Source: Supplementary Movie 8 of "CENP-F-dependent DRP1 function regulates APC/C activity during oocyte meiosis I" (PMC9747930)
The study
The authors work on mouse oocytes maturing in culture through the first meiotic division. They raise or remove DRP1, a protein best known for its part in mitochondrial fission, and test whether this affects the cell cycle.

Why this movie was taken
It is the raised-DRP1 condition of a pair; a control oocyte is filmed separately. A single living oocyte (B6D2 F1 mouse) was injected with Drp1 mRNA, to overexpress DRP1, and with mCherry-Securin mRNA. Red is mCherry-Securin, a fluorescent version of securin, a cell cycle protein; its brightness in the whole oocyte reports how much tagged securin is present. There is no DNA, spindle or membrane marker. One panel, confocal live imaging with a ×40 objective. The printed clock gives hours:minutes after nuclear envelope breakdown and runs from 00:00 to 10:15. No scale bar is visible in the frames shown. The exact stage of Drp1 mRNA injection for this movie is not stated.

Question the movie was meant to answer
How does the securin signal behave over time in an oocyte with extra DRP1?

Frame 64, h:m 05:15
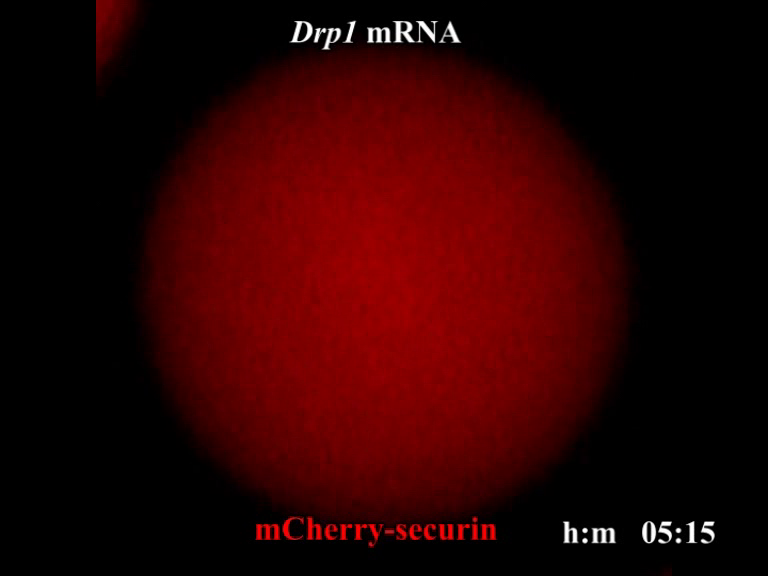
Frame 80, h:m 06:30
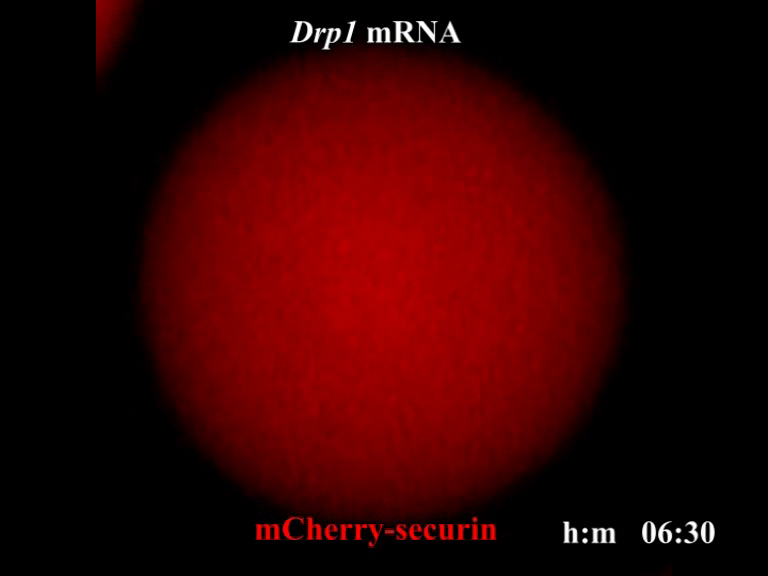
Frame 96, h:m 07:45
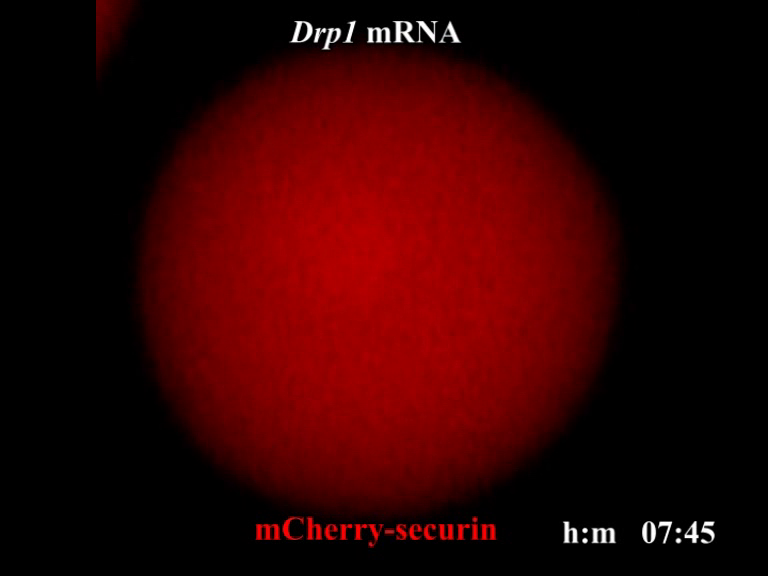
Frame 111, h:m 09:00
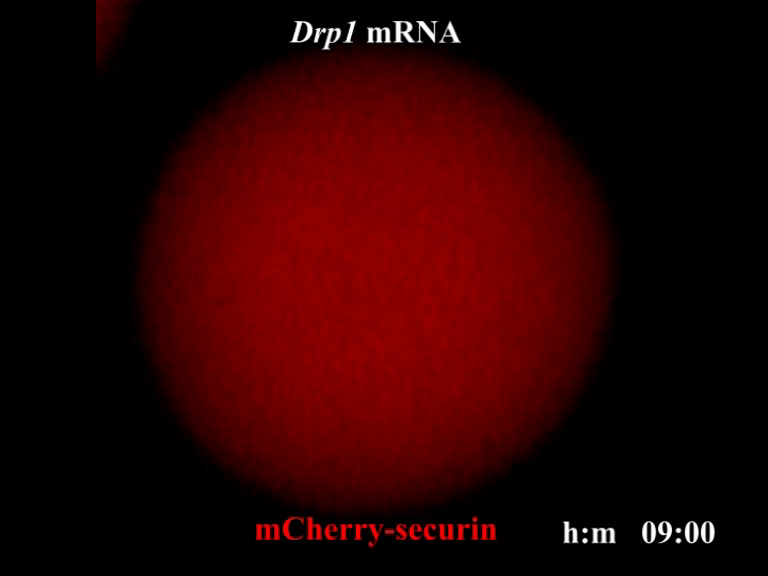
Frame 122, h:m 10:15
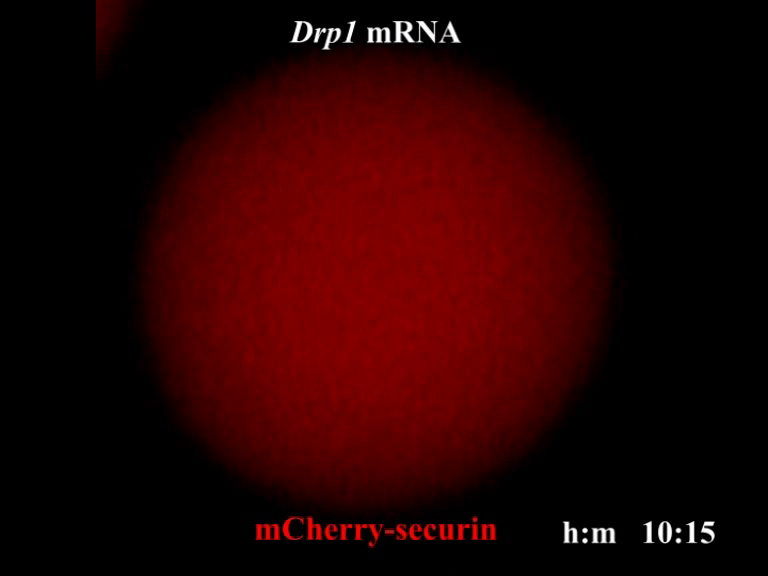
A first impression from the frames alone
Securin is kept: the oocyte turns from gain to loss but never enters a steep destruction phase. Seen: mCherry-securin peaks at about 07:00-07:30, then falls slowly and evenly, leaving about three-quarters of the peak at 10:15, still about twice the starting level. The notes record that the paired control lost more than half of its peak in about two hours. Established: enough APC/C-Cdc20 activity clears securin and cyclin B and frees separase. Inference: with extra DRP1 the APC/C stays weak or mostly restrained, so separase probably remains inhibited and the cell may be held in a metaphase I-like state. One oocyte per condition cannot assign the cause to DRP1.

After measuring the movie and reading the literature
Extra DRP1 blunts securin loss, as already published
In the one filmed mouse egg cell given extra DRP1, the tagged cell-cycle brake protein securin starts to fall about 45 minutes later than in its control and loses only about a quarter of its peak, which is what the authors themselves plotted and concluded.

Securin holds separase, the enzyme that lets chromosomes part, in check; a dividing oocyte normally destroys it quickly through the APC/C. The first reader said that an oocyte with extra DRP1 turns from gain to loss but never enters a steep destruction phase.

Two measurements temper this. A second oocyte, only partly in view and of unstated injection, falls to 52% at a fixed depth inside its edge, where the filmed oocyte keeps 74%; the control's neighbour falls to 33%. And 4 of 41 clock steps, the same in both movies, show near-repeated images, so hourly rates are approximate.

The filmed oocyte nevertheless behaves as described. Tagged securin climbs from 59.6 to 167.8 grey levels at 07:15 and stands at 123.1 at 10:15: 73% of peak, twice the start. The control rises almost in step (ratio 0.98-1.06 to 06:30), then drops from 153 to about 64, losing up to 93 units/h against 23. The slow fall is not even: about 20 units/h until 09:00, then 7-11. Nothing saturates, and the control's flat late plateau makes bleaching an unlikely cause. Percentages assume a linear display; the order survives a wide range of gamma.

In 2 of 2 other DRP1-raised movies opened, loss is shallow: cyclin B1 dips 12% and recovers, and with Apc2 plus Drp1 securin slides to 69%. Three of 3 controls fall steeply, one still falling at its end.

The best explanation is weakened APC/C-driven destruction. What is seen is a blunted fall in single oocytes; that DRP1 causes it, and how, rests on the paper's means, blots, APC2 binding and ubiquitination assays. That separase stays inhibited and the cell is held near metaphase I is untested here: there is no DNA or separase marker, and no polar body can be made out even in the control securin movie. In the paper about 70% of Drp1-injected oocytes still extrude one, about an hour late, though those were injected 3 h after NEBD.

Nothing here is new. The authors state that DRP1 overexpression suppressed securin destruction, and Fig. 5k plots this curve (n=3 per arm), easing from about 1.9 to 1.5 by 12 h against a control near 0.9. It runs past the movie's end, and on average no steep loss follows. Outside the source, gradual securin loss under an active checkpoint, and delayed or blocked division when securin is stabilised, were shown in PMC8280194. What remains is a small, untested split between rate and onset.

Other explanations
1) Slow individual oocyte or injection harm: not excluded by one movie, and the deeper fall of the neighbour shows oocytes in one dish may differ; the paper's means and polar-body counts argue against. About 12%. 2) Bleaching, focus, display: the control holds a flat plateau from about 09:00, both rise together until 06:30, area falls only about 8% over the fall. About 4%. 3) Higher tagged-securin load: starting levels and rise match within 6%. About 2%. 4) Continued synthesis hiding faster destruction: rise rates alike, 16 and 18 units/h at 4-6 h; would need later synthesis to differ. About 2%.

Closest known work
PMC9747930 (source, opened): same oocyte condition, same result, plotted and read as APC/C inhibition. Outside it, nearest is PMC8280194 (opened): in mouse meiosis I securin destruction begins about 2 h before separase activity; in nocodazole full-length securin declines only gradually, from about 13 h after GVBD; stabilised securin FF-A delays or blocks the polar body. Same: slow partial loss under a restrained APC/C. Differs: nocodazole or mutant securin, not DRP1. PMC3220673 (opened, passages): checkpoint delays cyclin B1-GFP destruction, one bivalent suffices; different reporter and perturbation. PMC8282184 (Cdc5L) and PMC9890537 (Septin 9): abstracts only. Left as new: nothing but a possible split of rate from onset.

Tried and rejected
Neighbour as bleaching reference: rejected as it rises and falls itself, but its deeper fall is now measured at fixed depth and reported. Polar body at high gain: none visible in Drp1 or control securin movie, so absence is uninformative. 'Even' decline: rejected for a decelerating one. First neighbour measure read zero because it sampled outside the panel; discarded.

